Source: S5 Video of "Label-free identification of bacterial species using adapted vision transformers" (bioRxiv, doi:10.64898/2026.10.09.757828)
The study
The authors film bacteria in narrow microfluidic traps ("mother machine" type, with medium flowing past) by phase contrast, without fluorescent labels, and train deep learning models to tell species apart from the time-lapses.

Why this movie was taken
It is one of a set showing one isolate per movie at different simulated optical resolutions. The bacterium is Klebsiella pneumoniae, clinical isolate EL4669, from the Clear medium dataset (precultured in Mueller–Hinton medium, imaged at 30 °C, 100× oil objective, NA 1.45). Grey levels are phase contrast; there is no stain. The 15 columns are versions of one recording: leftmost is unfiltered (NA 1.45), then Fourier-filtered to approximate numerical apertures from 1.40 down to 0.10. Differences between columns are computational, not biological. One frame every 2 min, 0 to 118 min, with a clock at top right. No scale bar; the paper gives the cropped trap width as about 1.45 µm.

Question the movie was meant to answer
What do the bacteria in this trap do over time, and which details can be seen at each simulated numerical aperture?

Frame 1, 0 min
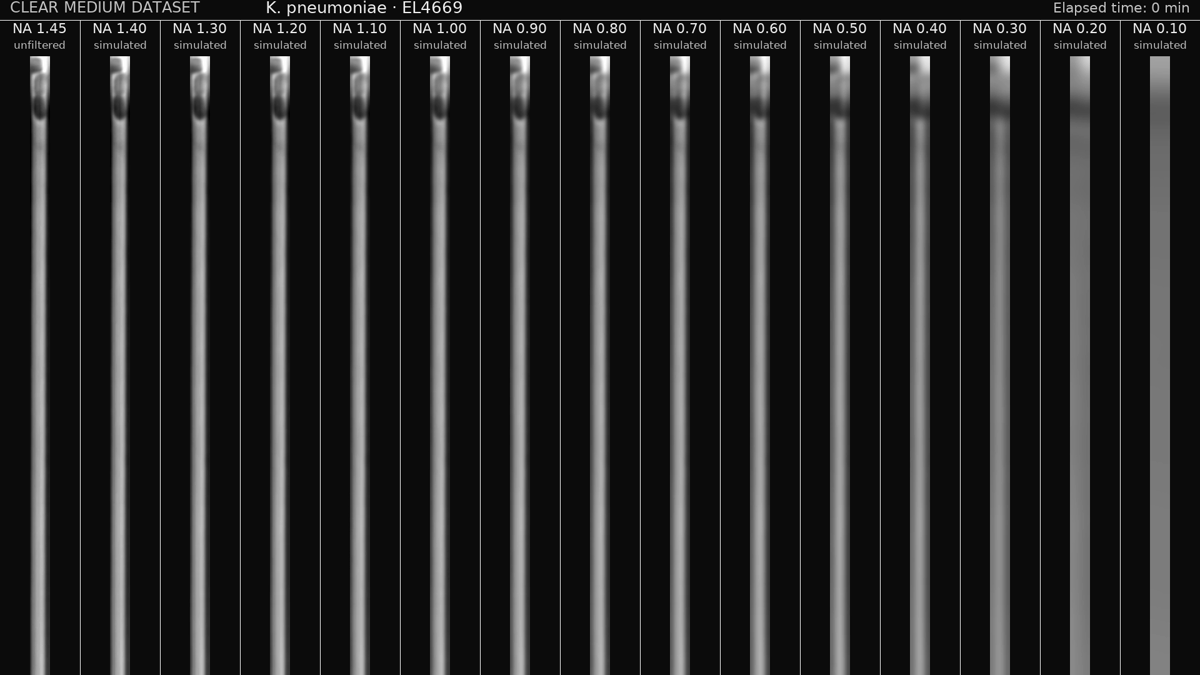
Klebsiella pneumoniae is a non-motile, usually capsulated Gram-negative rod. From other work, such rods lengthen by inserting new peptidoglycan along the side wall under MreB guidance, then an FtsZ ring builds a septum at midcell. A trap about one cell wide forces the descendants into single file, while flowing medium supplies nutrients and carries off cells that are pushed out. Unstained cells appear dark because their dense, protein- and ribosome-rich cytoplasm delays light more than the medium does. The experiment asks how growth, division and shape play out in such a lineage, and how much of that survives as resolution is reduced.

At the start two cells probably occupy the trap, both near its inner end, and the rest of the channel is cell-free. The outer one is short, plump and dark, roughly 1.6–1.8 µm long judged from the trap width, with no clear constriction. Behind it lies a paler body with a rounded, rod-like outline, probably a second cell seen against the bright trap end. The squarer block beyond, protruding from one side wall, is probably the physical stop of this type of chip, which holds cells back while letting medium pass (PMC12416834). One frame cannot show whether either cell is growing. The dark cell's rounded pole stays recognisable down to about NA 0.5–0.6; by 0.3–0.2 the cell is only a dark band, and at 0.10 faint shading.

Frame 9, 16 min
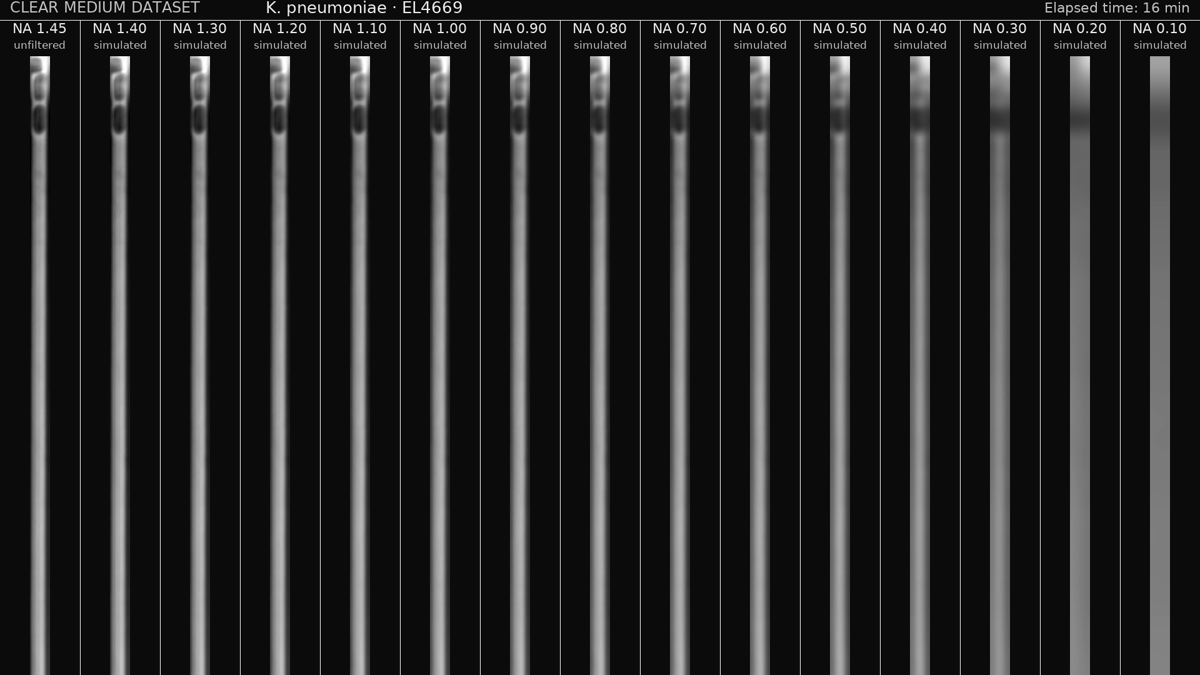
The dark cell is growing and being displaced along the trap. It hardly lengthens during the first 6–8 min, then grows from roughly 1.6 to 2.0 µm with little change in width, as expected if new wall is inserted along its sides. Its inner pole also moves about 0.6 µm away from the trap end, so elongation alone cannot explain the shift.

The paler body behind it shows a rounded outer pole that reaches steadily farther along the channel, as expected of a growing cell that pushes the dark one outward. The pair's combined length would double in about 40 min, slow for such rods, perhaps because the cells are still adjusting after being loaded. Why the inner cell looks paler is unclear; it lies against the bright trap end, and it may sit at another depth or be less dense.

From about 6–10 min a bright gap opens between the two. They could be sisters completing separation, or neighbours that had overlapped; no septum was seen forming. The dark cell shows no clear constriction yet.

The gap can be followed to about NA 0.5–0.6, while at 0.3–0.2 only the dark band's shift remains.

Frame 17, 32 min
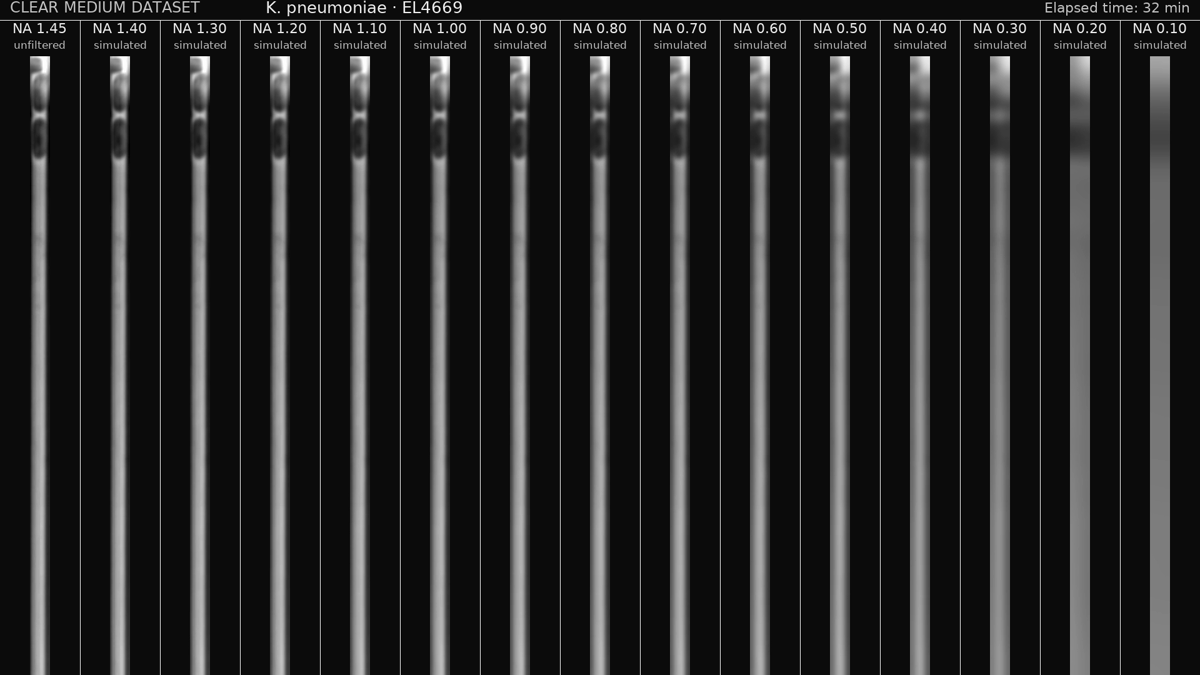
Both cells are now clearly growing, and the inner one drives the outer one along the trap. The dark outer cell lengthens from about 2.0 to 2.8 µm at nearly constant width, which fits side-wall insertion and would mean a doubling time of roughly 30 min, though the error is large at this scale. The inner cell extends from about 1.9 to 2.7 µm. Because the stop at the trap's inner end holds its inner pole in place, its growth goes outward and accounts for most of the dark cell's roughly 1 µm inner-pole shift.

The inner cell's new outer half looks nearly as dark as its neighbour, while the half beside the stop stays as pale as before. Its paleness therefore depends on position and is mainly optical, from the bright trap end, rather than a sign of low density.

The dark cell's interior becomes patchy, perhaps because nucleoids are separating, but neither cell shows a definite constriction. The widening gap now separates two bands down to about NA 0.3, while poles and internal texture need higher NA.

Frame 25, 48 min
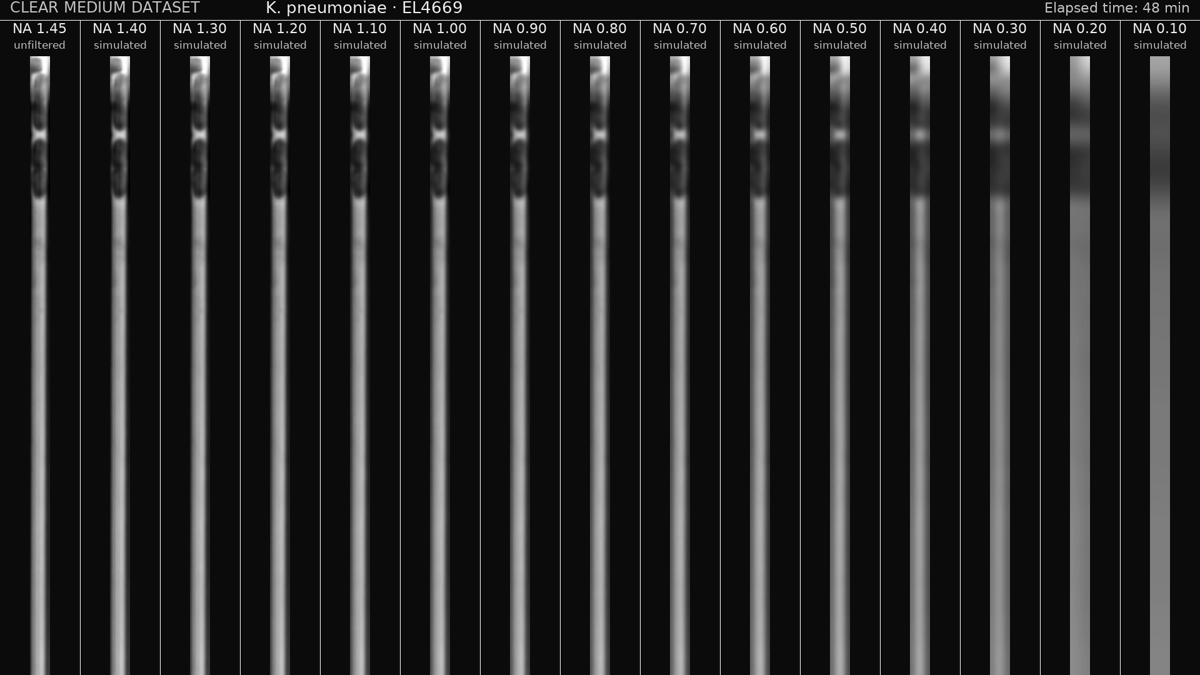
Both cells keep elongating at similar rates and now appear to be preparing to divide. The outer cell lengthens from about 2.8 to 4.2 µm and the inner one from about 2.7 to 4.0 µm, with little change in width. This implies doubling in a little under 30 min, slightly faster than before, so nutrient supply does not visibly limit either cell, including the one against the stop. In chips of this type medium can pass the stop (PMC12416834), so that cell may be fed directly.

The outer cell's far pole advances nearly 3 µm. Its own growth, the inner cell's push and a slightly wider gap all contribute. That gap may hold capsule or fluid keeping the bodies apart, but phase contrast cannot show which.

By 46–48 min the outer cell has a paler zone and possibly a slight waist near its middle, consistent with segregating nucleoids and early FtsZ-driven constriction. The inner cell's mottling is harder to interpret, and neither cell has separated into daughters.

The wider gap is now faintly detectable at NA 0.2, whereas the midcell detail blurs away below roughly 0.6–0.7.

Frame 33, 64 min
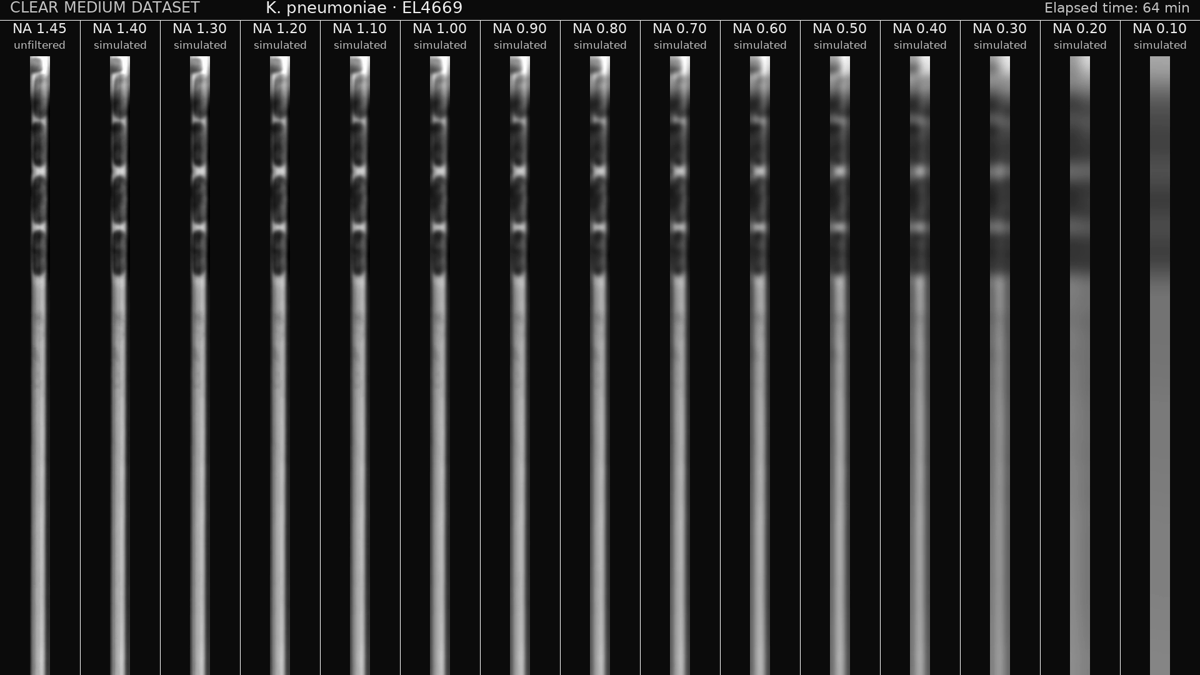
Both cells divide nearly in step, giving four in single file. In the outer cell, the waist suspected at 48 min deepens into a midcell cleft by 54–56 min and a bright gap by about 60–62, supporting the earlier reading of early constriction. The inner cell follows a few minutes later, and its gap is still narrower. FtsZ-guided septal wall synthesis probably builds the new poles, with hydrolases then splitting the shared wall. The new gaps resemble the one opened at 6–10 min, which strengthens the sister-cell explanation for that pair.

Growth continues through division: each pair's summed length rises from about 4.2 to 6.4 µm, doubling in roughly 25–30 min, and the front advances nearly 6 µm. Daughters measure about 3.2 µm, against 2 µm for the starting cells, perhaps because cells enlarge as they recover from preculture.

The outer sisters' gap persists to NA 0.3, faintly 0.2; the inner sisters' gap fades around 0.3–0.4.

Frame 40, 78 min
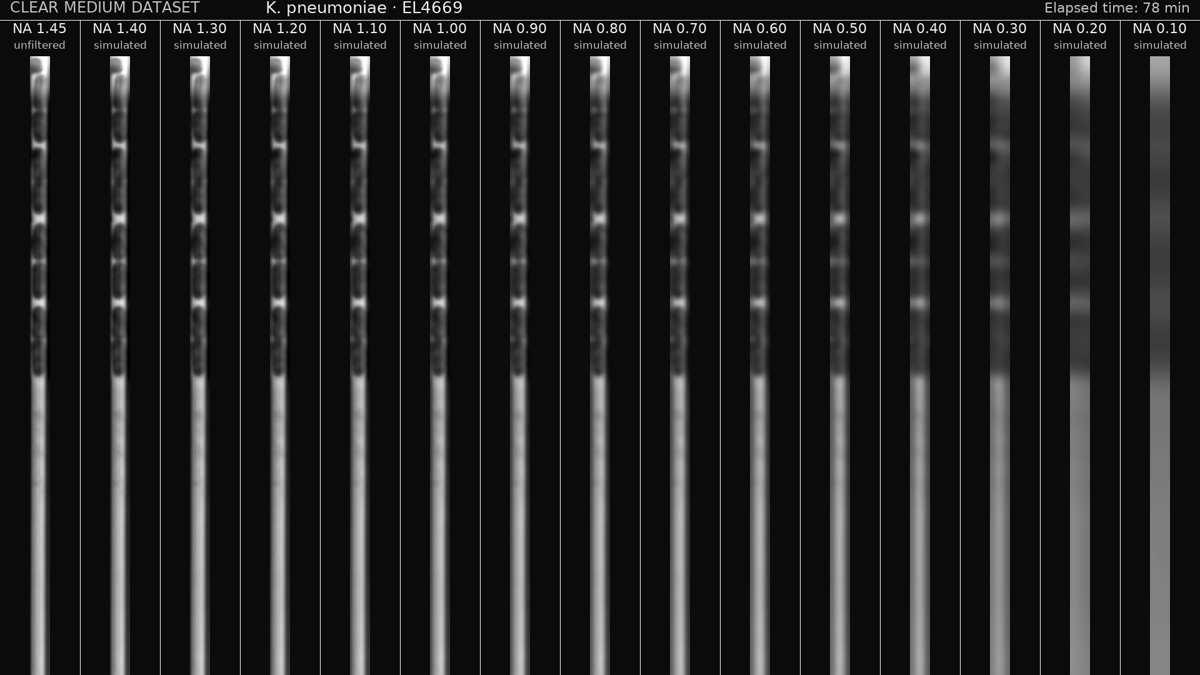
A second round of division is starting, but the four cells are no longer in step. The third cell from the stop forms a midcell band by 72–74 min; the innermost follows at about 76–78 min and the outermost only faintly at 78. The second shows mottling but no definite septum. Sisters have thus drifted apart in timing, probably through small differences in growth and division-machinery assembly. These bands are narrow, so the daughters probably remain attached while septal wall forms and splits. The innermost cell's nearly central band also supports its pale end being part of the same cell.

Cells average about 5.2 µm, up from 3.3, implying doubling in roughly 22–24 min, and they drive the front 7–8 µm outward. Faster growth and larger size at division favour the earlier suggestion of recovery from preculture; in *E. coli*, richer growth similarly enlarges cells.

The clearest new septum fades near NA 0.4, the fainter two around 0.6–0.7; older, wider gaps persist to 0.3–0.2.

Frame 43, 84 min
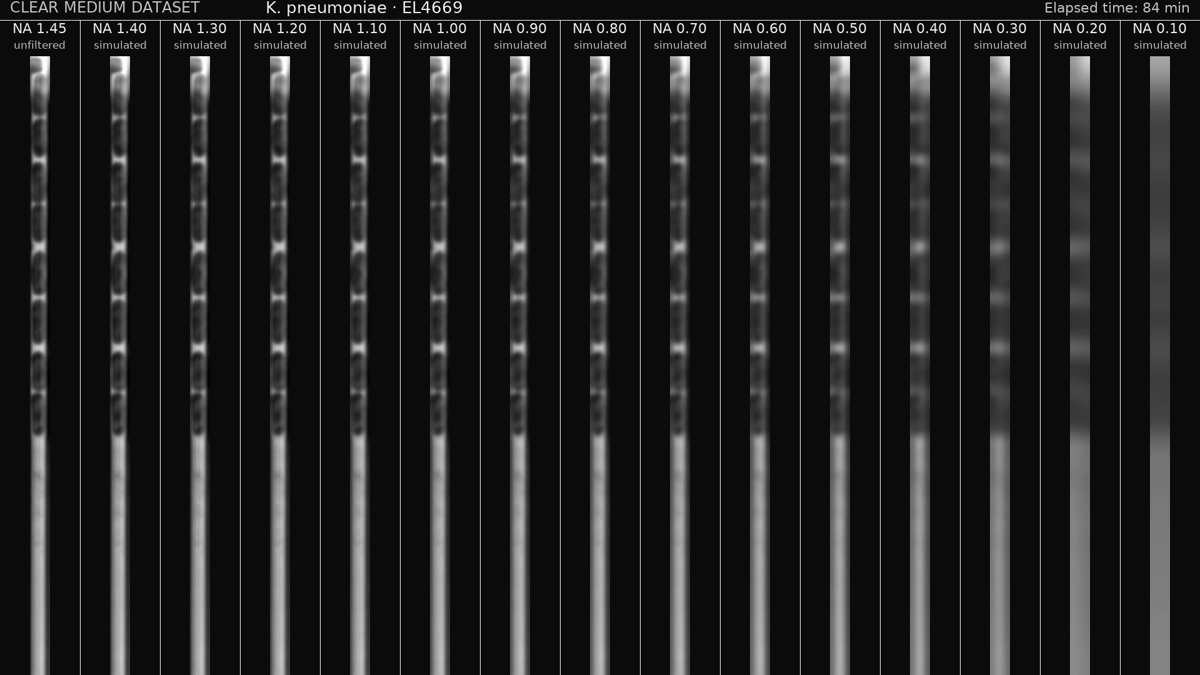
All four cells are now partitioning, giving eight daughter compartments in single file. The second cell from the stop, unseptated at 78 min, gains a faint midcell band at 80 min that is clear by 82–84. Its lag behind the third cell is therefore a delay of roughly 6–8 min, not a failed division. The third cell's band has brightened into a notched gap, so its daughters are probably separating as hydrolases split the septum; the other three remain narrower.

Each band lies very close to midcell. In *E. coli*, the Min system and nucleoid occlusion confine FtsZ there, and similar control is likely here.

Septation does not slow growth: the file lengthens by about 20% in 6 min, a doubling time near 23 min. The front advances about 4 µm in gradually larger steps, as expected when every cell adds length exponentially.

The third cell's division is visible to about NA 0.3, the second's only to about 0.5.

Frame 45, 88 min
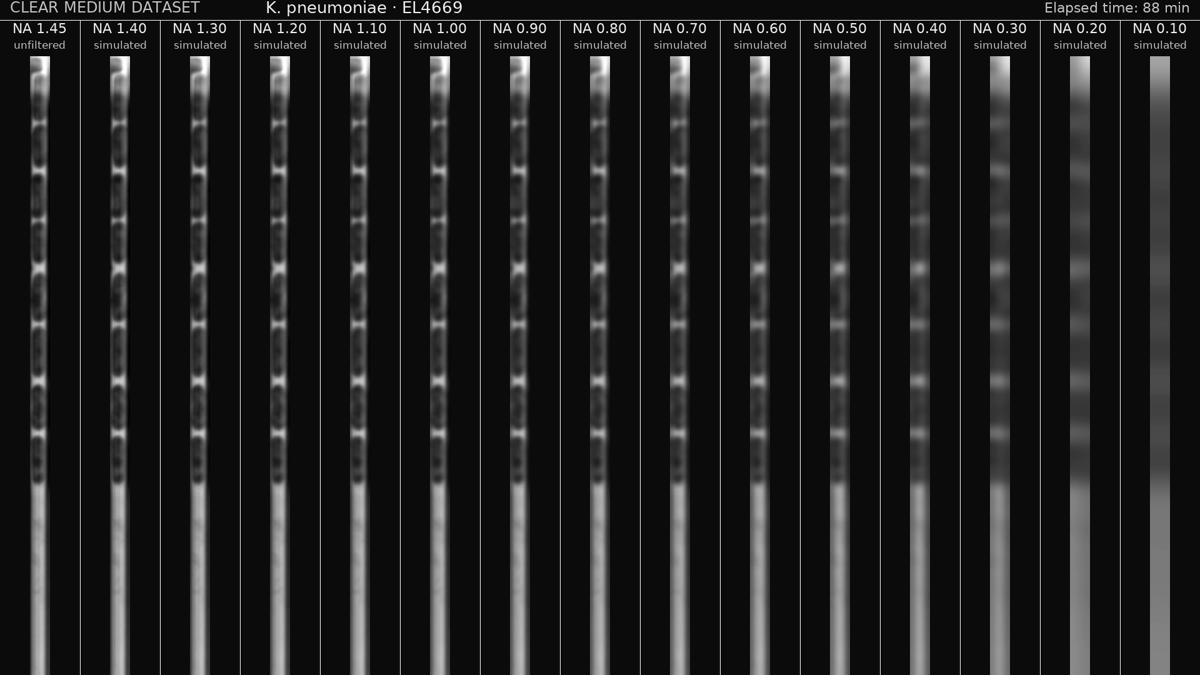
The eight daughters are now separating while they keep growing, and the outermost pair has made the largest advance. Its narrow septal band of 84–86 min becomes a bright, notched gap by 88, about 10 min after the band was first suspected. Cell-wall hydrolases have probably split much of the shared septum, letting the new poles round up. The second cell's septum has also become clearer but stays thinner, as does the innermost one. The outermost cell has therefore overtaken the innermost, whose band appeared no later, so septation speed, as well as its onset, seems to differ between cells.

The file lengthens by about 13–14% in 4 min, a doubling time near 22 min, and pushes the front roughly 3.7 µm outward. The third cell's daughters are the longest, about 4.2 µm against 3.5–3.9 µm. Their mother was also longer, so it may have divided first because it reached division size sooner. No daughter shows a definite new septum.

The outermost gap now persists to NA 0.3, faintly 0.2; the second cell's fades near 0.4–0.3.

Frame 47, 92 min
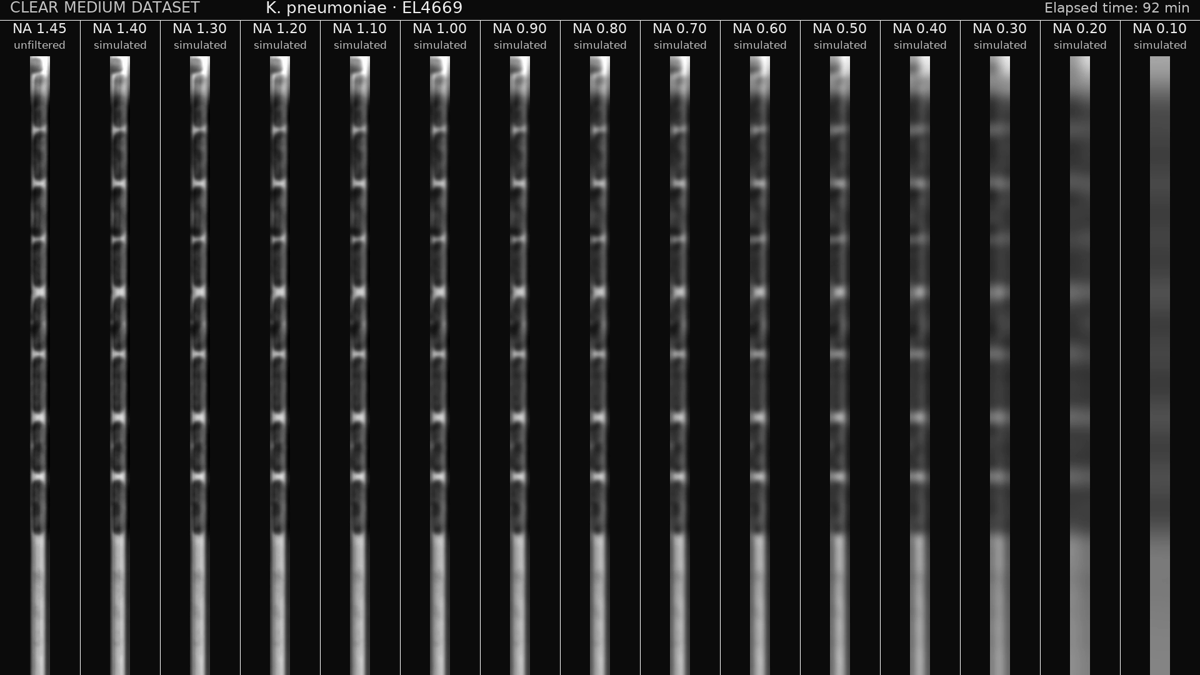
The eight daughters are now mainly elongating between divisions, and all of them contribute to the outward flow. The file lengthens by about 12–13% in 4 min, a doubling time near 23 min, so the earlier acceleration seems to have levelled off. The innermost septum moves only about 0.4 µm while the front moves 3.8 µm, with a nearly even gradient between. Such a gradient arises when each cell adds length in proportion to its size and pushes everything beyond it.

The outermost sisters now have a gap almost as bright as the older ones, whereas the third cell's gap, which opened earlier, stays narrower. Separation therefore does not simply follow septum age; perhaps outer cells face less drag and part more freely. The second and innermost cells' septa remain thin.

The third cell's daughters, still longest at about 4.7 µm, should divide early. The inner one is patchy, possibly from segregating nucleoids, but no new septum is definite.

The outermost gap persists to NA 0.3–0.2; this patchiness fades near 0.6.

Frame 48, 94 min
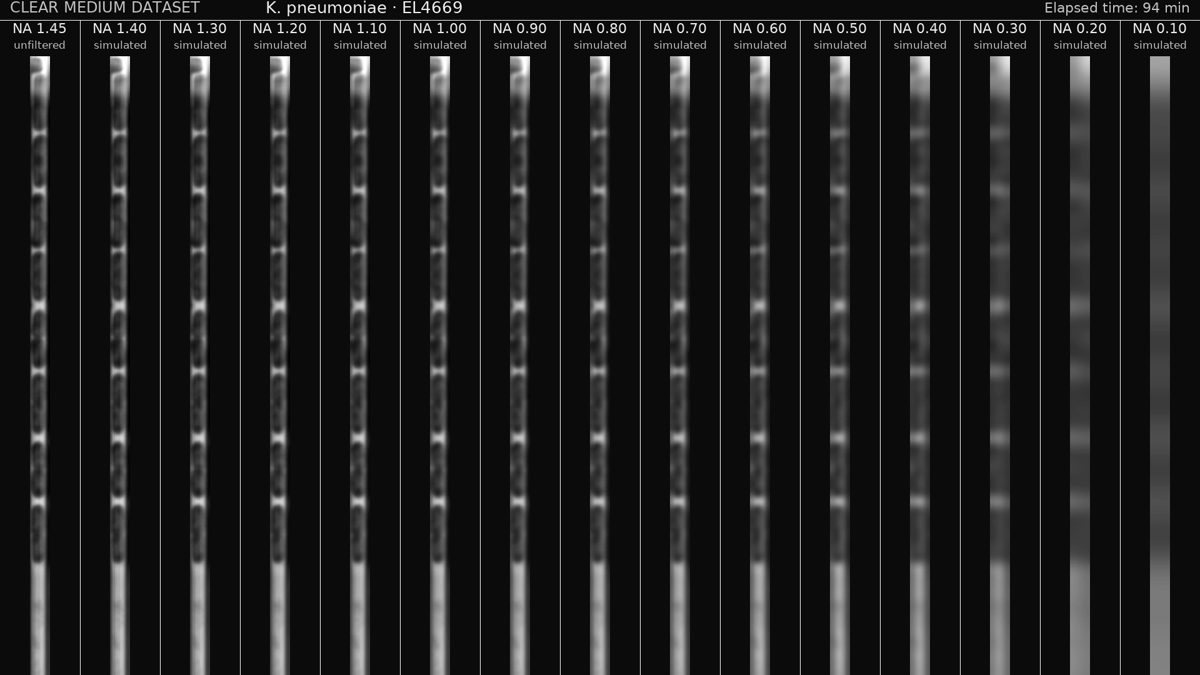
The inner daughter of the third cell is probably starting a third round of division. The pale spot on one flank at 92 min is now matched on the opposite flank, almost exactly at midcell, hinting at a shallow constriction. This supports the earlier suspicion of nucleoid segregation, with FtsZ-directed septal synthesis probably beginning, but no complete band crosses the cell. Its mother's band appeared at 72–74 min, so a new one now would imply a cycle of roughly 20–22 min, close to the file's doubling time. The cell is among the longest, at about 4.9 µm, so the prediction of early division is holding. Its slightly longer sister and the seventh cell show only fainter, uncertain midcell marks.

Growth stays steady: the file lengthens by about 6%, doubling in about 23 min, and the front advances about 2.1 µm. The thin septa of the innermost and second cells' daughters barely change.

The possible constriction fades near NA 0.7–0.6.

